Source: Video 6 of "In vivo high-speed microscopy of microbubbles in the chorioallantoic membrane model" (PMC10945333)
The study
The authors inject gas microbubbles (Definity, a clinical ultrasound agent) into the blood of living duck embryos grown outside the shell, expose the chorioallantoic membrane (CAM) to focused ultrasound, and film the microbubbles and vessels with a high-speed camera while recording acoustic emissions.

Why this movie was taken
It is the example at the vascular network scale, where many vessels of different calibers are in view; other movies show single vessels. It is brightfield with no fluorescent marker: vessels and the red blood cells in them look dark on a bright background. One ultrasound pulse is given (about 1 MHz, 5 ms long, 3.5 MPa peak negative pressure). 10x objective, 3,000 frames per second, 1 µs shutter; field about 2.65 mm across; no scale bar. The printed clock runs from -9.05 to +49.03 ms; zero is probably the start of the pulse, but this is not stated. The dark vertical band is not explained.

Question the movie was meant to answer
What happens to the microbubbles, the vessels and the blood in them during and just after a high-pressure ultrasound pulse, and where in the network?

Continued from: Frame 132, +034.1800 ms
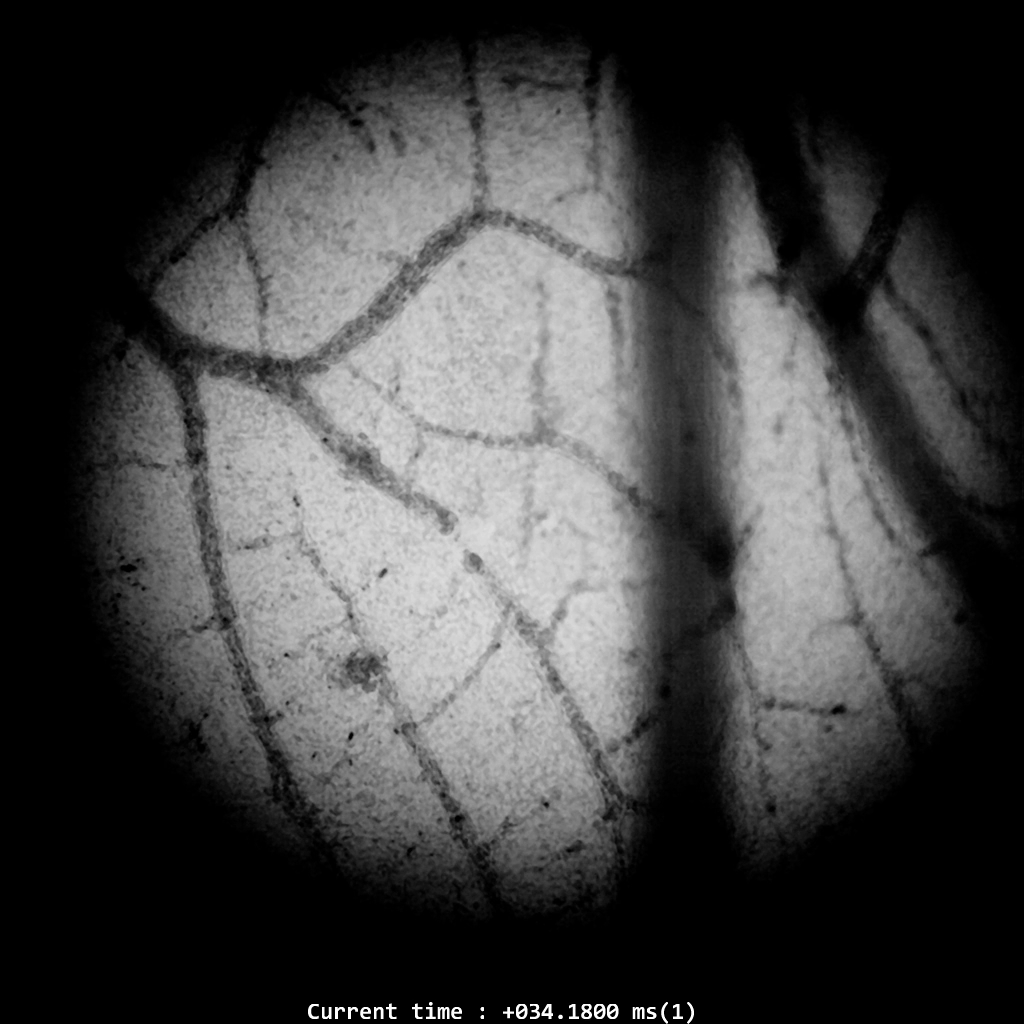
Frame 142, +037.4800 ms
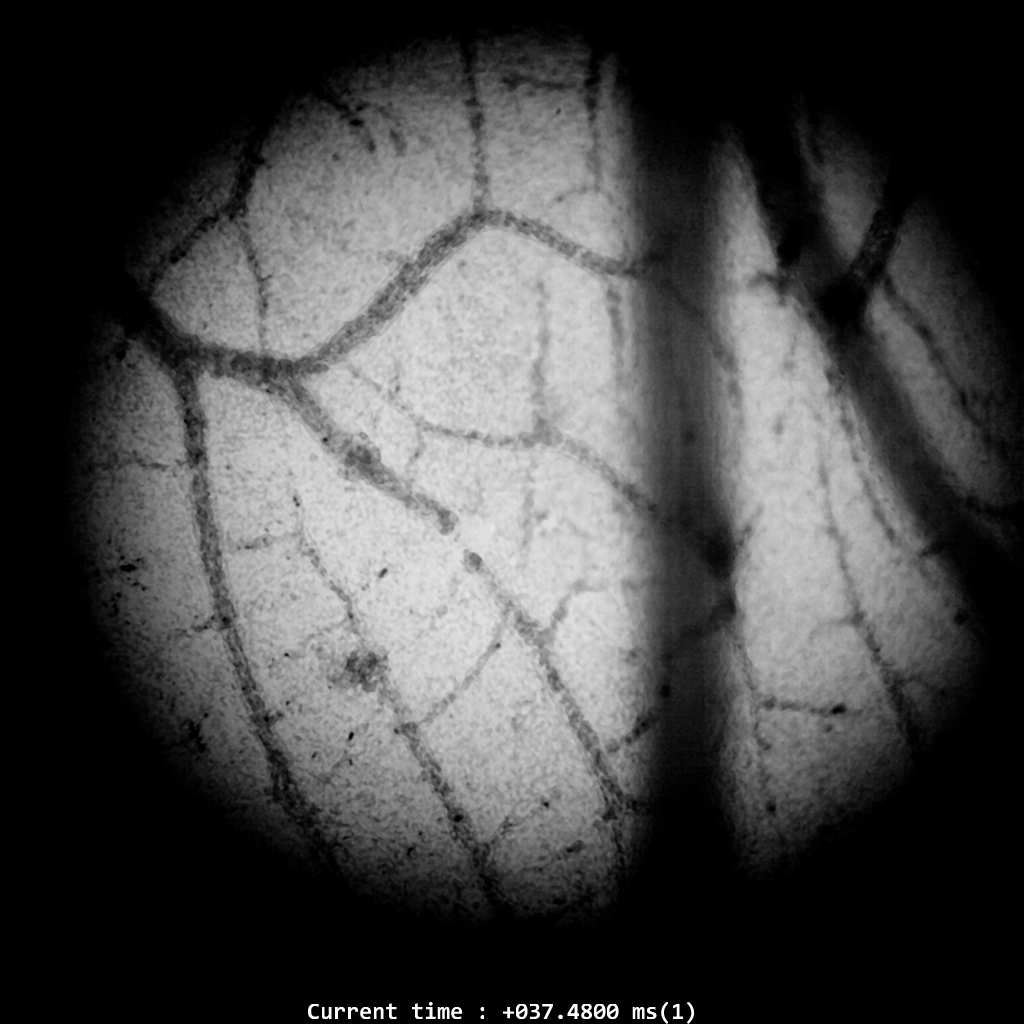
Leakage continues at several sites, while the break in the injured branch settles at about 80 µm. Cells near its blunt front still creep at about 2 mm/s, and those beyond the break return at about 1 mm/s, so both ends are being packed against it without closing it. If the lumen were open, that supply should have bridged more of the gap, so it is probably pinched, torn or plugged; clear plasma held between two plugs remains possible.

The cluster beside the twig and its fringe span about 195 by 140 µm, with single dark grains visible at the edge, as expected for red cells loosening into the stroma. The haze at the beaded vessel's junction has widened, and cells still approach it at about 7 to 8 mm/s while the part of that vessel nearer the fork carries only about 0.3 mm/s. Below it, a dark spot about 35 µm across lies beside a faint twig where nothing stood before the pulse. These are probably smaller leaks, although the junction is less sharply focused.

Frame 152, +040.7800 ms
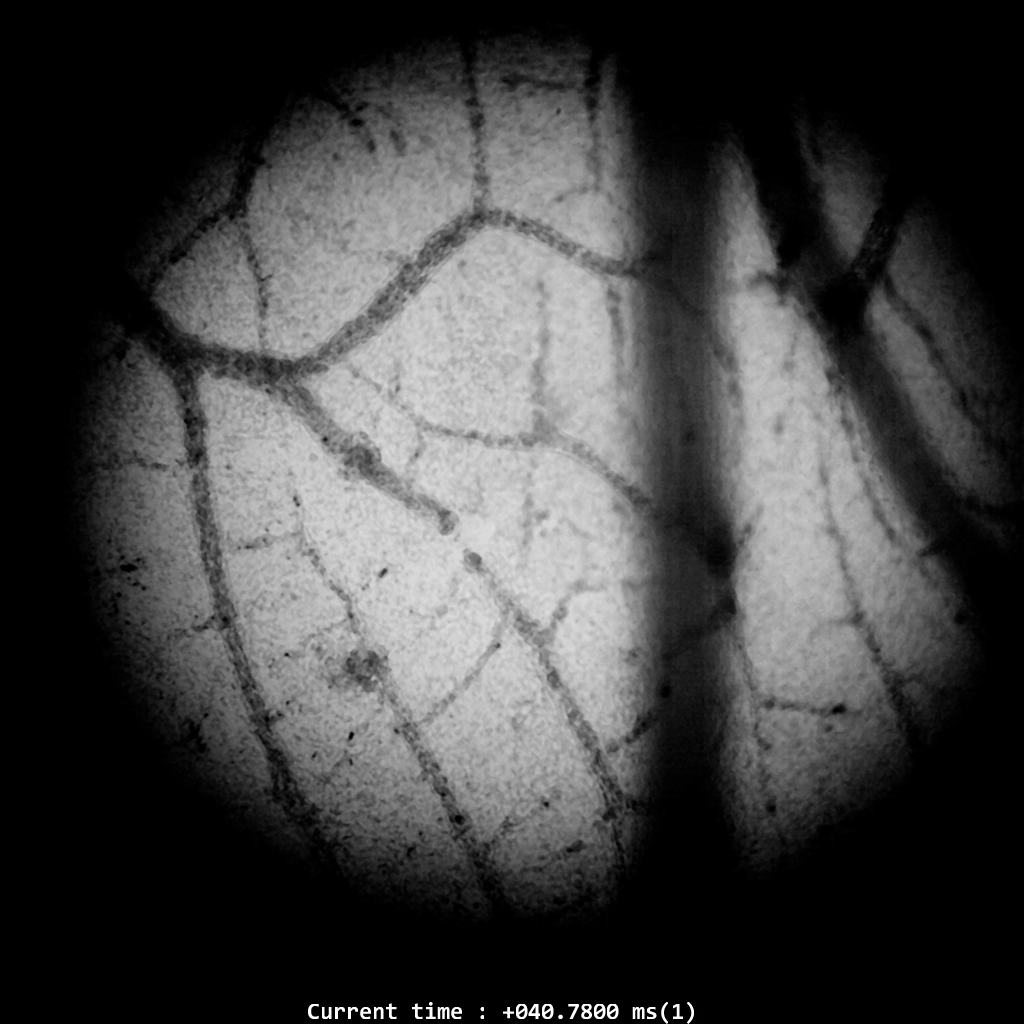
The swelling on the injured branch now looks like escaped blood and not only packed cells. Its lobes bulge well past the old vessel outline and it measures over 120 µm across a branch that was about 55 µm wide. Cells still arrive from the fork at about 6 mm/s but leave toward the break at only about 2 mm/s, so the swelling must take up part of the difference. A stretched segment could hold some of them, but the irregular, grainy edge fits cells pushed through the wall into the stroma better.

The cluster beside the twig resembles it in grain and keeps growing, to about 200 by 165 µm with its fringe. Cells still reach it at about 13 mm/s. The junction haze and the small spot below it also darken slightly.

Blood driven out only by the gas would have stopped spreading once that push ended. Growth this long after the pulse therefore points to a continuing pressure difference across holes that have not closed. The twigs beyond the dark band show no such pools.

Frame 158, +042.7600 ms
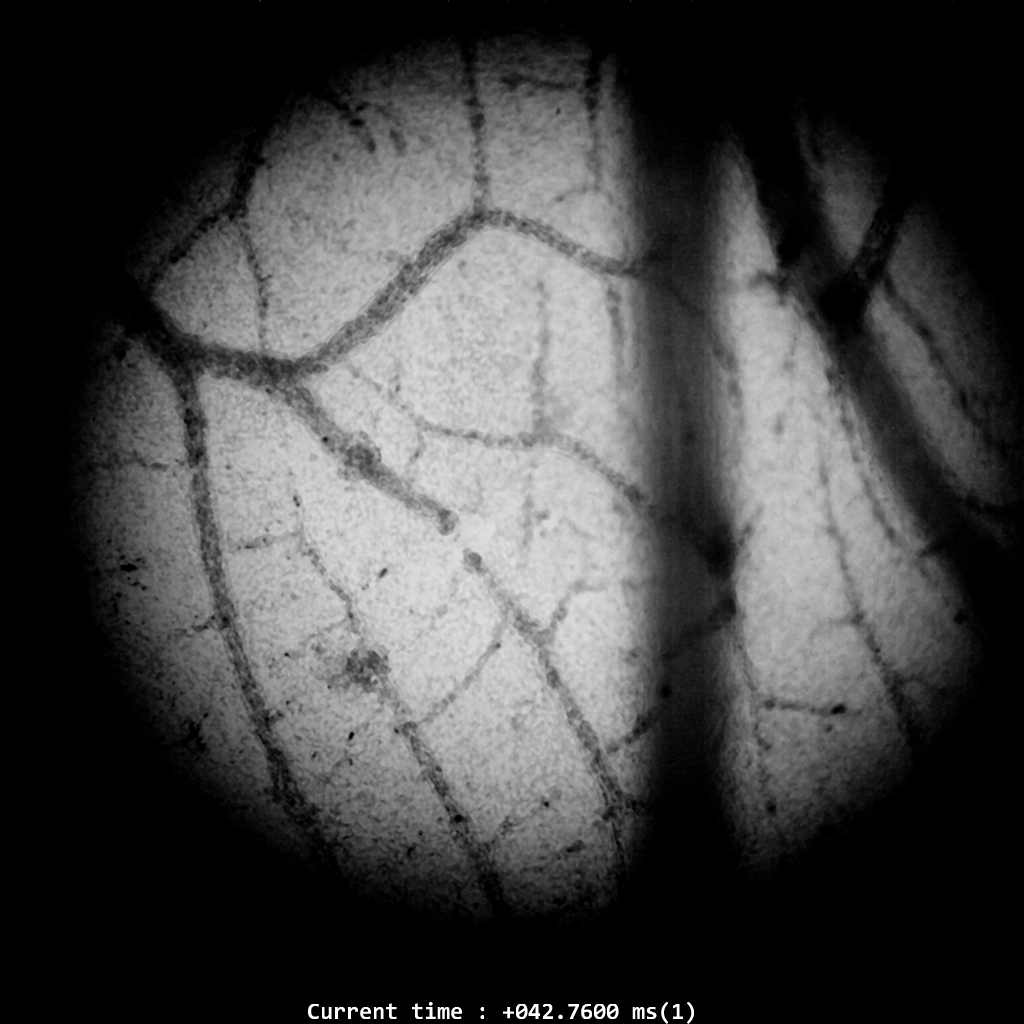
The leaks go on enlarging slowly, while the vessels beyond the dark band look unhurt. There, a branch still carries its cells at about 0.2 mm/s in the direction it had before the pulse, and the short side branch still ends in the compact dark spot it carried then. Its place and size are unchanged, so it is not bleeding caused by the ultrasound. The reversed and speeded flow is therefore not a general response of the membrane but belongs to the vessels connected to the injuries.

In these 2 ms the fringe of the cluster beside the twig darkens further, and cells still arrive at about 13 mm/s. The clear break still separates its two red-cell ends. The swelling nearer the fork keeps a lobed outline about 145 µm across. It cannot yet be in mechanical balance, because cells still enter from the fork at about 5 mm/s, faster than they move on toward the break, although any growth in so short an interval is near the limit of what can be seen.

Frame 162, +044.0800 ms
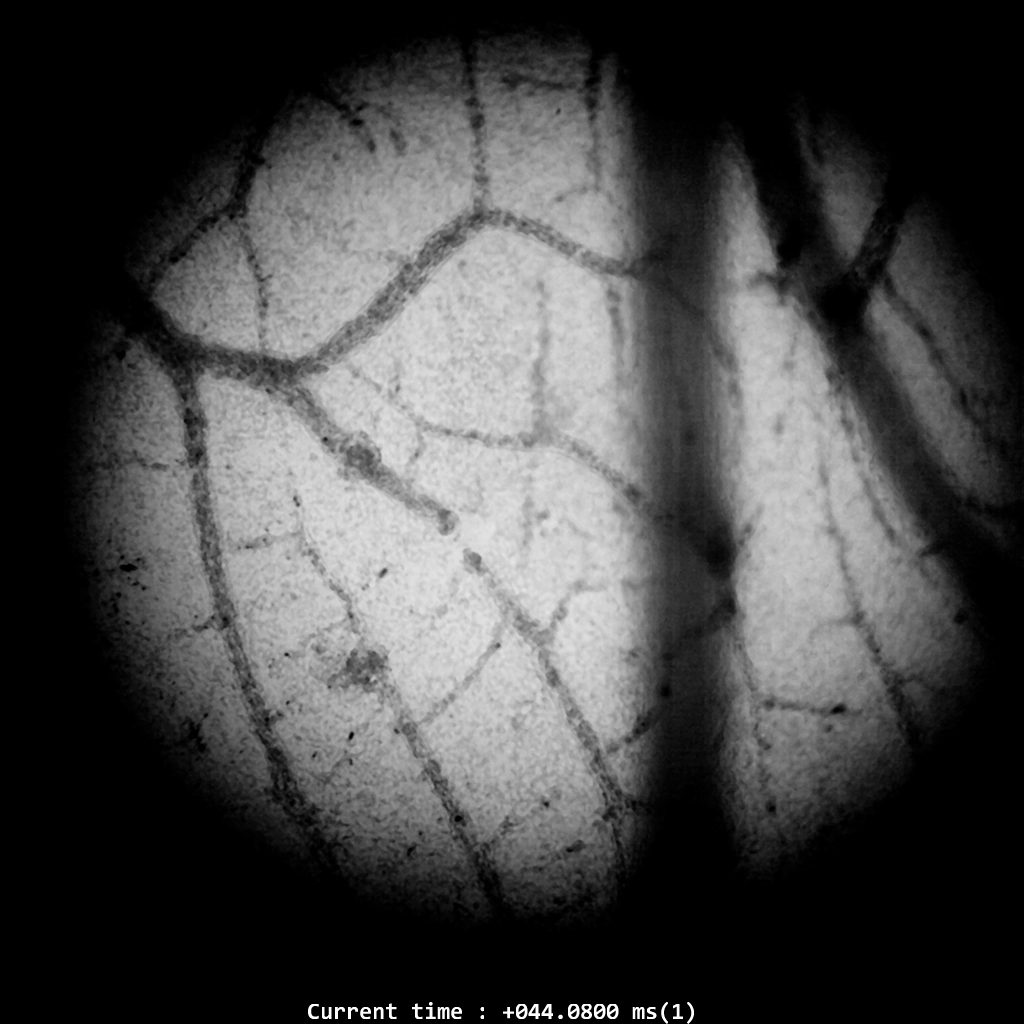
The pools barely change over these 1.3 ms, but the flow that feeds them continues: cells move some 5 to 7 µm along the injured branch near the fork and about 15 to 20 µm along the lower twig toward its cluster. The break keeps its shape.

The two edges of the break resemble each other. The fork-side column ends in a rounded, slightly swollen tip, and a matching cap sits on the far column, with a thinner stretch of cells behind it. Gas expanding inside the lumen could have pushed cells both ways and begun such a pair of plugs, but both ends have rounded and darkened since, as cells from each side packed against them. A vessel torn across, with its ends pinched shut or pulled back by wall tension, would look similar.

No pool has formed in the break itself, although cells press toward it from both sides, which favours ends that are closed. The swelling and the twig, by contrast, behave as open holes.

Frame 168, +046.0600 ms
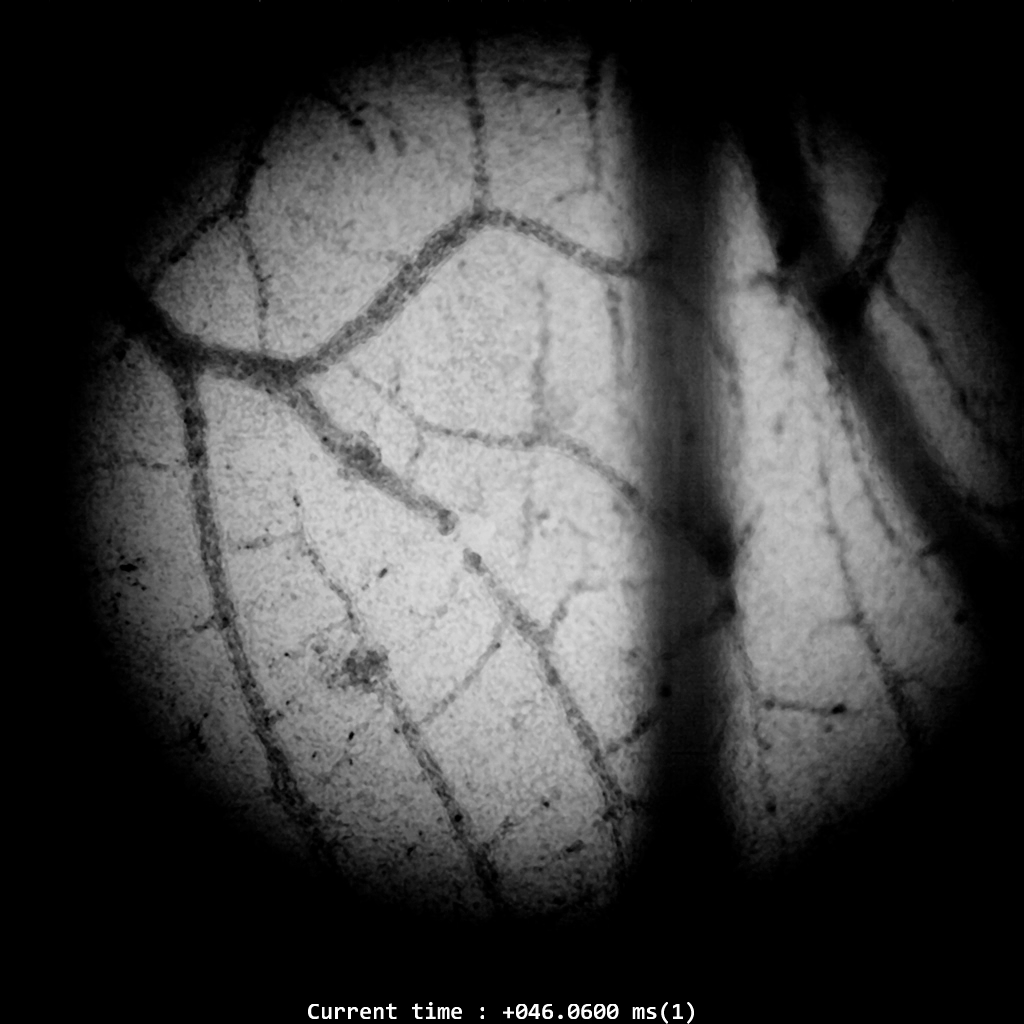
Bleeding continues at a few sites. The cluster beside the twig spreads to about 220 by 165 µm with its fringe, and cells still reach it at about 13 mm/s. The swelling nearer the fork stays about 145 µm across, and the haze at the beaded vessel's junction is slightly larger. The two blunt red-cell ends still face each other across the clear break. Beyond the dark band, the beaded twigs vary only with the lamp.

The injury therefore lies on the descending branch, the fine twig on one side of it and the finer beaded vessel on the other, while the trunk and the remaining branches keep continuous columns. The break lies where the larger gas cloud sat. The swelling lies about 150 µm farther along the branch than the smaller cloud did, and no large cloud was seen at the twig, so pairing each wound with one cloud is uncertain. Bubbles may have acted between frames or stayed too small to see. Damage to the endothelium elsewhere would also be invisible without a tracer.

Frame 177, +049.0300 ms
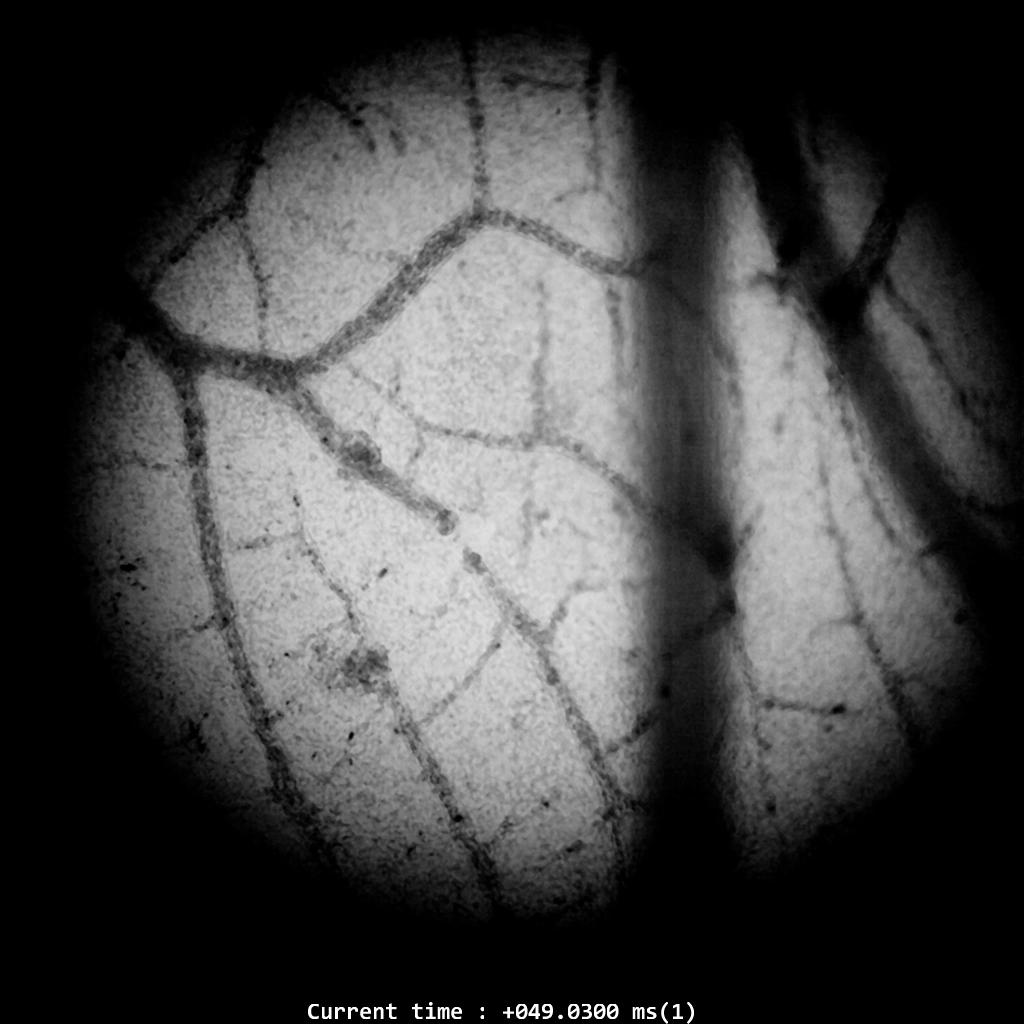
The membrane is still bleeding when the recording ends. The cluster beside the twig now spans about 225 by 170 µm with a loose grainy fringe, cells still stream toward it at about 13 mm/s, and the swelling on the injured branch is about 145 µm across. The haze at the beaded vessel's junction and the small spot below it remain visible. The clear break, about 75 µm long, still separates two blunt red-cell ends.

The movie thus shows two timescales. Driven bubbles gathered into clouds, bowed a vessel and displaced its red cells within about 2 ms, and the wall recoiled almost at once. Then, over the following 45 ms or so, blood ran backward from the trunk into the injured branch, and along smaller vessels toward the leaks, while pools grew outside the lumens. The inflow from the fork has slowed from about 13 to 5 mm/s, but the twig's supply has not.

The wall itself is never seen to tear; the holes are inferred from the growing pools and from more cells arriving than leaving. The recording covers about a fifth of an assumed heartbeat, too short to show clotting or constriction. Later frames could show whether the pools seal and whether the break reopens.

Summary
The CAM's vessels carry red cells in thin endothelial tubes, and injected bubbles travel with them until ultrasound drives them. From -9.05 to -1.13 ms the network looked intact, and red cells drained toward the fork and away along the trunk at about 0.3 to 0.4 mm/s, so these are probably venules. At -0.80 ms gas clouds appeared. One seemed to leave the branch descending from the fork and reach the finer beaded vessel beside it, bowing the branch, which recoiled by +0.19 ms. At the same time a stretch of the fine twig on the branch's other side was pushed sideways.

From about +4 ms, when the pulse probably ended, blood ran toward the injuries. It flowed backward along the trunk at about 6 mm/s, falling to 3, and into the injured branch at about 13 mm/s, falling to 5. It reached the twig's wound at a steady 13 mm/s or so. Dark pools grew: beside the twig from about 70 by 100 µm at +4.48 ms to 225 by 170 µm at +49.03 ms, and on the branch from about 65 to 145 µm across. The fork-side column refilled up to a blunt end, and its pale gap narrowed from about 140 to a clear break of 75 µm. The trunk and most branches stayed continuous.

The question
The movie answers much of it. Driven bubbles gathered into clouds, displaced red cells and bowed a branch within about 2 ms (-0.80 to +1.18 ms). Red cells then left the vessels for the rest of the recording: the frames at +4.48, +20.98, +37.48 and +49.03 ms and the kymograph show the pools growing, and more cells enter the wounded segments than leave them. The authors' caption also describes vessel damage and red-cell leakage. In their single-vessel movie at 2 MPa, a similar clump of cells visibly pours out through the wall. The clearest injuries lie on one branch about 55 µm wide, a twig about 30 µm wide and probably a junction on the beaded vessel, not on the trunk. Individual bubbles and endothelium are unresolved, so wall rupture is inferred, and one pulse cannot establish which calibres are most vulnerable.

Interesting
1. Flow reverses in a drainage vessel. The branch emptied toward the fork before the pulse, then filled from it, so a hole may turn the venous trunk into a supply. My confidence in the reversal is high. Its cause is less sure: pressure and elastic recoil probably both act at first, but the twig's supply does not fade. Pressure measurement, or filming over several heartbeats, could separate them.

2. The break settles between rounded red-cell ends although cells press toward it from both sides. No pool forms there, so the ends are probably closed, by tearing, pinching or plugging. My confidence in the break is high, in its mechanism low. An endothelial label plus tracked red cells would test it.

3. Smaller sites appear late. A haze grows at the beaded vessel's junction from about +21 ms, where cells arrive at 6 to 9 mm/s and few are seen to leave along that vessel, and a dark spot lies beside a faint twig by +37.48 ms. These are probably leaks too, from vessels whose damage was not obvious at first. My confidence is moderate for the haze and lower for the spot. Depth-resolved imaging with a plasma tracer could test this.

